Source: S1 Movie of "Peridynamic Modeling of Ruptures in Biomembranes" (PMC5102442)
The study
The authors combine confocal microscopy with computer simulations to ask how a spreading lipid membrane responds to mechanical stress. There are no cells. Multilamellar lipid vesicles (soybean polar lipid extract) are placed on a silicon oxide surface in buffer containing 4 mM calcium. Lipid spreads from this reservoir as a circular patch of two stacked bilayers: a lower (proximal) one fixed to the surface and an upper (distal) one that is mobile. The reservoir is gradually used up.

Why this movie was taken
It is one of three experimental recordings of such patches, made for comparison with simulations. Single panel, top view, laser scanning confocal, 40x oil objective. Red is the membrane dye TR-DHPE, which marks lipid; black is background. Sampling was 0.62 Hz (about 1.6 s per frame); the printed clock runs from 0 to 165.135 s. No scale bar is shown.

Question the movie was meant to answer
How do the outline, the area and the distribution of lipid in the patch change over time, and where do any changes begin?

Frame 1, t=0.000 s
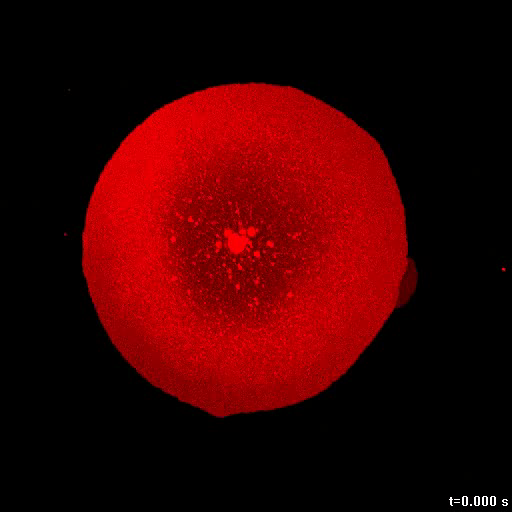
The system is a flattened lipid sac: two stacked bilayers joined at the patch edge, where the membrane folds from the upper sheet into the lower one. Calcium bridges lipid headgroups to the oxide, and in similar preparations this adhesion drives spreading: the upper bilayer slides outward over a thin water film, rolls over the edge and is laid down as new lower bilayer. The multilamellar vesicle supplies that lipid. As the supply runs down, continued adhesive pull should raise tension in the mobile upper sheet, and the experiment asks how the patch yields.

At this moment the patch is still a broad, nearly circular double bilayer with no sharp-edged hole, consistent with fairly even radial spreading. Small corners along the rim suggest local pinning. The reservoir appears reduced to a compact dye-rich core with scattered, partly radial specks, probably vesicle or tubule remnants, so it may be near exhaustion. TR-DHPE is dimmer around the core, but the gradual boundary argues against an open pore; less lipid, or membrane lying out of focus, could explain it. A much dimmer lobe at one side of the rim is probably single bilayer, perhaps where the double membrane has locally failed or retracted. One frame cannot show whether the edge is moving.

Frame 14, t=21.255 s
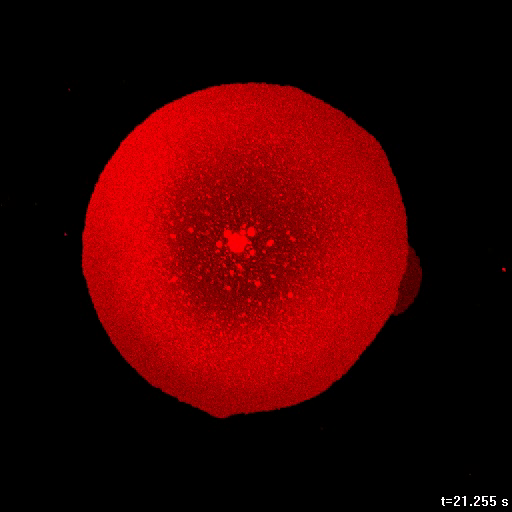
The patch is now changing mainly at one place on its rim, where the dim lobe keeps spreading. Over 21 s the lobe advances gradually onto bare oxide and lengthens more clearly in both directions along the rim, while the rest of the outline hardly moves. The double bilayer therefore seems to have nearly stopped spreading as a whole, while adhesion still draws lipid outward at this weak point. The weak TR-DHPE signal still fits a single bilayer. Probably the fold joining the two sheets has opened here, letting lipid from the upper sheet feed the adhering layer. The lobe's outward advance corrects my earlier suggestion that retraction alone might explain it.

The boundary between lobe and double bilayer has barely moved inward, so any lipid loss from the upper sheet is still small. Around the core, small remnants shift position, but the dim zone neither sharpens nor clearly widens, so there is no sign of a central pore.

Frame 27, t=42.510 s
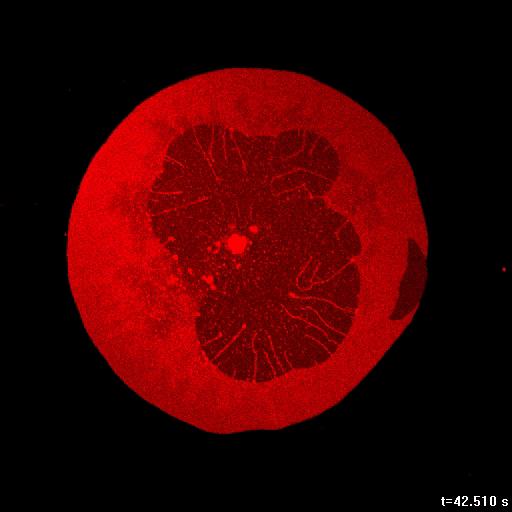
The upper bilayer has ruptured beside the reservoir, and adhesion is now pulling the freed sheet outward. For about 15 s the patch barely changed while the lobe crept. Between 36.0 and 37.6 s a sharp-edged pore, already about 4% of the patch, opened between the core and the dim lobe; by 39.2 s it had spread round the core as separate bulges, exposing lower bilayer with TR-DHPE as weak as in the lobe. Tension probably exceeded the sheet's strength as reservoir supply failed; other double bilayers rupture this way above a lysis tension (PMC8399221). The exact starting point is unresolved, but it lay on the lobe-facing side of the reservoir, inside the patch rather than at the rim.

The whole rim resumes spreading almost at once, with patch area up roughly 20%. By rough estimate, the lipid lost from the opening matches the new double bilayer, as expected if the upper sheet rolls over the edge. The neighbouring rim has caught up with the lobe.

The pore edge lags on the side away from the lobe, where remnants and mottled dim patches border it, and leaves thin lipid threads, probably tethers where calcium pins the two bilayers together. Many blobs round the core go with the sheet, shrinking the bright reservoir by about a third, so it gives up some lipid here.

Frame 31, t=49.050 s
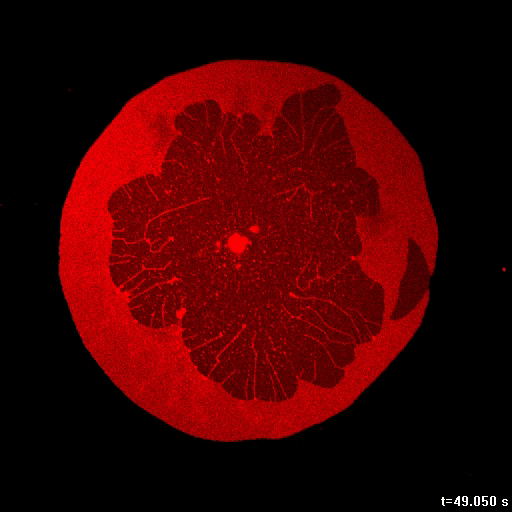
The upper bilayer keeps rolling outward over the rim, but its inner edge now advances as separate lobes, giving the pore a flower-like outline. Broad bulges move between cusps that stay nearly fixed, probably where calcium holds the two sheets together. The side away from the dim lobe, which had lagged, gives way among its bright lipid remnants and catches up, so that delay was temporary holding. New rounded buds push into the remaining double bilayer within a frame or two, so release is stepwise locally.

Threads keep their inner ends in place and lengthen or branch at the receding edge, supporting the idea of lipid left behind at anchors.

Patch area rises by roughly 10%, about half the previous gain, so spreading is slowing, probably as tension relaxes and drag grows. The dim lobe's inner boundary holds still while double bilayer advances past its flanks, consistent with immobile single bilayer.

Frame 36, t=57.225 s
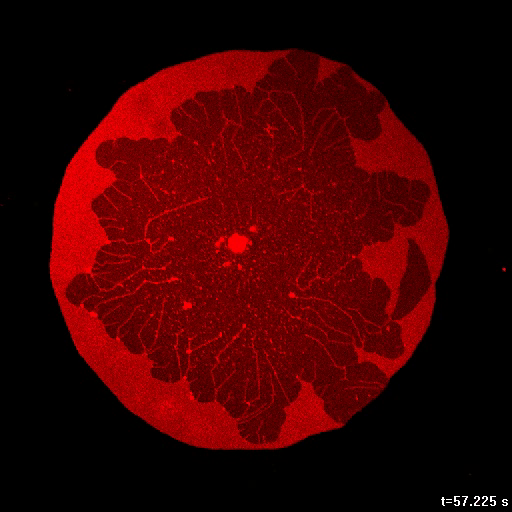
The upper bilayer is running out in places: its growing pore now reaches the patch rim, cutting the double bilayer from a continuous ring into patches. Pore lobes break through first beside the upper sheet's already narrow margins, near 54 s, then at a further stretch by 57 s. The rim speeds up, often about twofold, as a pore lobe approaches, then drops abruptly to slow creep once it arrives and flattens. Drag between the sheets probably sets the speed: a narrower upper sheet has less membrane to drag over the lower one, until no mobile sheet remains to roll over the edge.

The pore still opens by rounded buds that widen and sprout new buds between nearly fixed cusps. Line tension should smooth such cusps, so their persistence strengthens the case for pinning, probably by calcium. Threads lengthen from them, and a bright remnant once attached to the pore edge is now stranded inside.

Patch area gains about 10% again and, unlike just before, at a nearly constant rate, because stretches that speed up offset those that stall. The original dim lobe keeps its inner boundary, separated from the pore by a thin strip of double bilayer; new double bilayer has also rolled past its outer tip and closed it off from bare oxide.

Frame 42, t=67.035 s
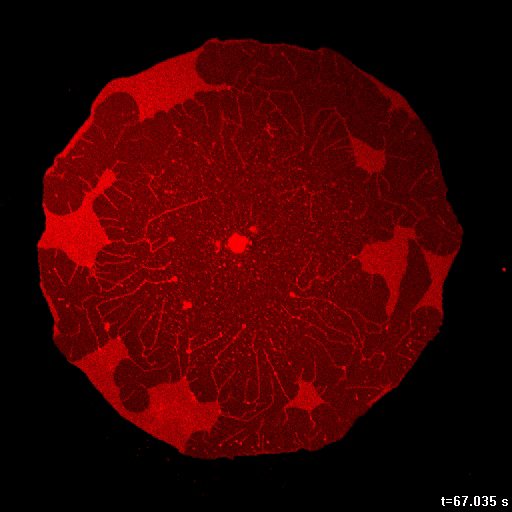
The upper bilayer is now breaking up into islands as its broad remaining arc, away from the dim lobe, gives way. Buds there reach the rim at about 59 to 60.5 s, then widen sideways along it, so islands also shrink from their flanks. A few islands have lost contact with the rim; their star-shaped outlines curve inward between thread-bearing cusps, as expected if pinned points, probably calcium contacts, hold a sheet that can no longer feed the edge.

Patch area still grows roughly 10%, but the rate falls by about a fifth, with advance concentrated where double bilayer meets the rim, making the outline angular. One stretch shows that arrival of the pore need not end spreading: a bright strip appears outside a lobe and the rim keeps creeping outward. The strip tapers away from an island, so lipid probably flows along the edge fold, although an unresolved sliver could have remained.

The original dim lobe joins the pore at one end by about 59 s, while its inner boundary stays nearly fixed. The double bilayer between lobe and pore thereby becomes the largest detached island.

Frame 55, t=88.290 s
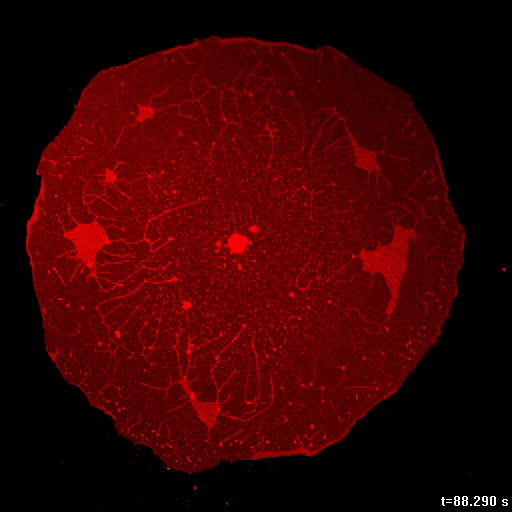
The upper bilayer has nearly run out, and the patch is settling into a single adhered bilayer carrying a few pinned islands. Sheets still joined to the rim drain first: between about 67 and 78 s most thin, neck and break away, and about four fifths of this interval's 7% area gain occurs then. The rim afterwards slows to a gain of little more than 1%, as expected once adhesion has little mobile lipid to pull out.

The last margin strips drain lengthwise. One retreats toward a fixed corner and another shifts sideways along the rim, strengthening the case for lipid flow within the edge fold.

Detached islands drain more slowly but do not stop: the largest, near the original dim lobe, loses only about an eighth of its area, whereas one of similar size on the opposite side loses over a third between 74 and 88 s despite having left the rim. Smaller ones shrink or vanish, perhaps into threads or the lower bilayer. One island's neck thins to a thread by 85 s, then splits, leaving branched threads. Elsewhere, long threads disappear or leave rows of specks, probably by breakup of thin lipid tubes.

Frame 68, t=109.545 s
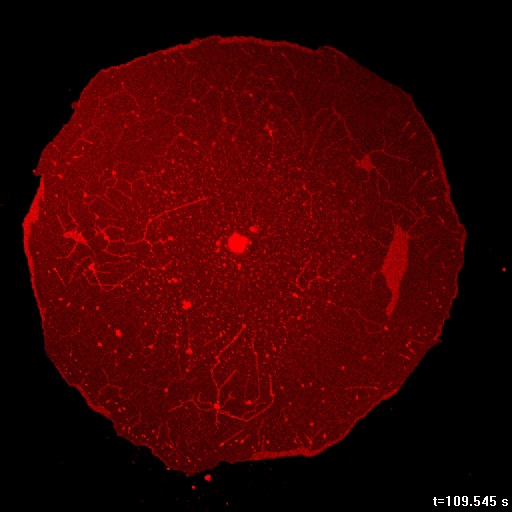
The detached islands of upper bilayer keep draining, and their lipid now appears to collect at the rim. Strips of double bilayer along the edge, at their smallest near 88 s, more than double in area by 109 s at several separate stretches. In the clearest one the inner boundary stays fixed while the outer edge rolls onto bare oxide. New strip plus a 1% gain in patch area add up to roughly nine tenths of the area the islands lose, so most of that lipid can be accounted for as renewed spreading.

Small islands disappear or reduce to threads by about 98 s; one collapses to a branched thread junction between roughly 92 and 98 s. The large island opposite the dim lobe shrinks steadily, narrows between fixed anchors and separates into small remnants by 109 s. The largest island loses about a fifth of its area by 103 s, then drains faster as its reservoir-facing arm is drawn in, leaving a speck at the old tip and a spindle between two anchors, as expected if a pin gave way.

Line tension along the open edges probably adds to the pull from the rim. No continuous upper sheet links most islands to the strips and surviving threads do not visibly swell, so lipid probably travels through the lower bilayer, entering it perhaps by calcium-promoted fusion at contacts; tubes too thin to see remain possible.

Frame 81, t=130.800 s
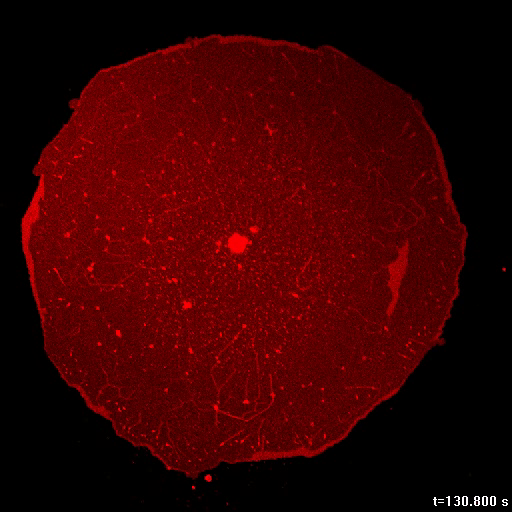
The remaining upper bilayer keeps draining, now from its threads and last islands, while the rim keeps gaining lipid. The small island nearest the largest one shrinks between its anchors to a thread junction by about 121 s and then fades; another, on the opposite side of the reservoir, collapses to specks. The largest island loses nearly half its area as its reservoir-facing bulge is reshaped, and by 131 s one tip has lost its thread and pulled back, probably after a pin let go.

Threads fade across the patch without obvious swelling of their junctions. Bleaching alone is unlikely, since the rim strips stay bright, so their lipid probably passes into the lower bilayer, perhaps by fusion at calcium contacts.

The rim strips grow by about a third, and patch area by just under 1%. Small dim buds, probably single bilayer, appear or grow outward at a few points on the rim. Together these gains exceed what the islands alone lose, so fading threads probably supply some of the rest. That strengthens the case for lipid moving from the pinned remnants to the edge, most likely through the lower sheet, although the route itself is not seen.

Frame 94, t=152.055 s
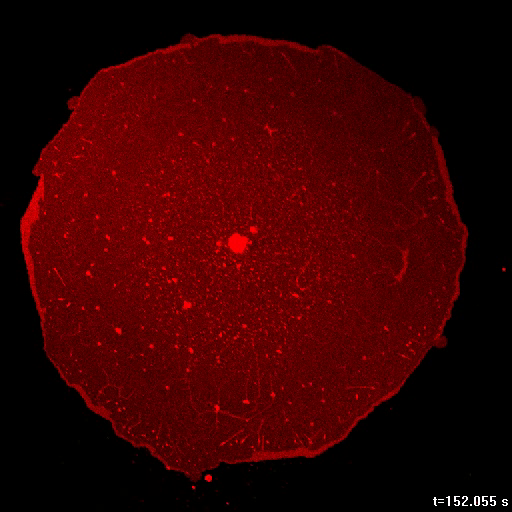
The last broad island of upper bilayer is now almost gone, leaving the patch close to one adhered bilayer with a double-layered margin. The island narrows at its waist and splits at about 137 s. Its smaller part withdraws toward the far anchor and disappears by 152 s, while the larger part shrinks to a thin crescent, its reservoir-facing edge hollowing between two held tips. Line tension alone should not pinch a flat ribbon; steady lipid loss between pinned ends probably thinned the waist until it broke.

Threads also fade or vanish, including one arm of the bright V-shaped thread, whose junction persists. No visible swelling accounts for the lost lipid, which still fits transfer into the lower bilayer.

The double-bilayer strips at the rim gain about a fifth more area, lengthening along previously thin stretches. The small dim buds enlarge into rounded lobes, and another appears beside a bright strip, where lipid seems to escape locally as single bilayer. Since strips and lobes grow together, the lobes are not simply draining the strips. Total area rises by less than 1%, but this and the new strip together exceed what the last island gives up, so threads or another unresolved source must contribute.

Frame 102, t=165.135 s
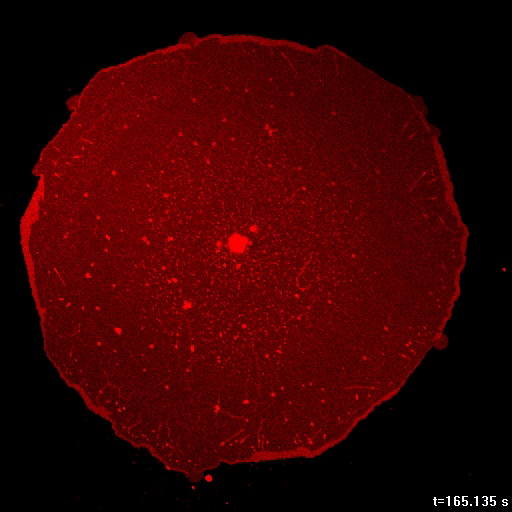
The last broad island of upper bilayer has now drained, leaving essentially one adhered bilayer with strips of double bilayer along the rim, fine threads and specks. The crescent thins from about 154 s, contracts to a small junction by 157 s and is gone by about 160 s. Its area falls no faster than before, in fact somewhat more slowly as it shrinks, so it vanishes because little is left, not because draining accelerates. That fits loss limited by the length of its open edge or by its few remaining contacts. No neighbouring thread visibly swells, so transfer into the lower bilayer remains the likeliest route, though unproven.

Long threads also fade, including the curved one near the V junction and much of that junction's remaining arm; compact anchors persist.

The rim strips still gain about a tenth in area and most dim lobes enlarge slightly, so slow spreading continues even though total area is nearly constant. The reservoir core keeps its size and brightness through this last decline, suggesting its remaining lipid is no longer connected to a spreading sheet, rather than fully used up.

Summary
Adhesion to the oxide, probably calcium-assisted, pulls the upper bilayer outward, where it rolls over the rim and becomes new lower bilayer. When supply from the reservoir fails, the upper sheet itself must provide the lipid.

From 0 to about 36 s the patch nearly stalled, and only a dim, probably single-bilayer lobe crept from its rim. Between 36.0 and 37.6 s the upper sheet ruptured beside the reservoir, on the side facing that lobe, probably under tension, and spreading resumed. The pore grew by rounded buds between nearly fixed, thread-bearing cusps, which suggests that pins hold the two bilayers together. It reached the rim from about 54 s; the rim sped up locally as each pore lobe approached, then slowed sharply. The upper sheet was islands by 67 s. Rim-connected pieces mostly drained by 78 s; detached islands shrank more slowly, and the last broad one vanished near 160 s. Meanwhile, from about 88 s, strips of double bilayer along the rim grew roughly fourfold. The patch ended as essentially one adhered bilayer with these strips, threads and specks. The reservoir lost about a third of its bright area during rupture; its compact core then persisted.

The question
The movie answers this largely. The outline goes from nearly circular to angular, with small late lobes. Patch area rises about 78% overall, mostly between 36 and 78 s, then nearly plateaus. Lipid moves from a broad double bilayer (0 s) to a ring around a lobed pore (49 s), islands (67 s) and nearly all single bilayer with a growing double-layered margin (131–165 s).

The main failure begins beside the reservoir, between it and the dim lobe, between 36.0 and 37.6 s; the lobe was already present at 0 s. The exact nucleation point is unresolved because the pore already covers about 4% of the patch when first seen. Tension, pinning and the path of island lipid are inferred, and absolute area is unavailable without a scale.

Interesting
1. Islands cut off from the rim still drain, without visible swelling of neighbouring threads, while double-bilayer strips grow at the distant rim. From 88 to 109 s, new strip plus new patch area match about nine tenths of the island area lost. The lipid probably crosses through the lower bilayer, entering by fusion at contacts. The shrinkage and strip growth are certain, the route only moderately so. Photobleach or photoactivate dye in one island and follow its spread toward the strips, with and without a calcium chelator.

2. Cusps and thread ends stay put while buds advance between them. They could be calcium bridges or surface defects that pin the sheets. I am confident of pinning, less so of its cause. Vary calcium, chelate it mid-rupture, and compare repeated patches on the same oxide area.

3. Final area is below twice the initial area, and total dye signal, corrected for uneven illumination, stays within about 10%, as expected if the upper sheet supplied nearly all the growth. The reservoir gave up some lipid at rupture, then kept the rest, so it may have disconnected rather than emptied. This is tentative, because core brightness is partly saturated. Label the reservoir separately, calibrate intensity, and photobleach the core's surroundings to test for recovery before rupture.

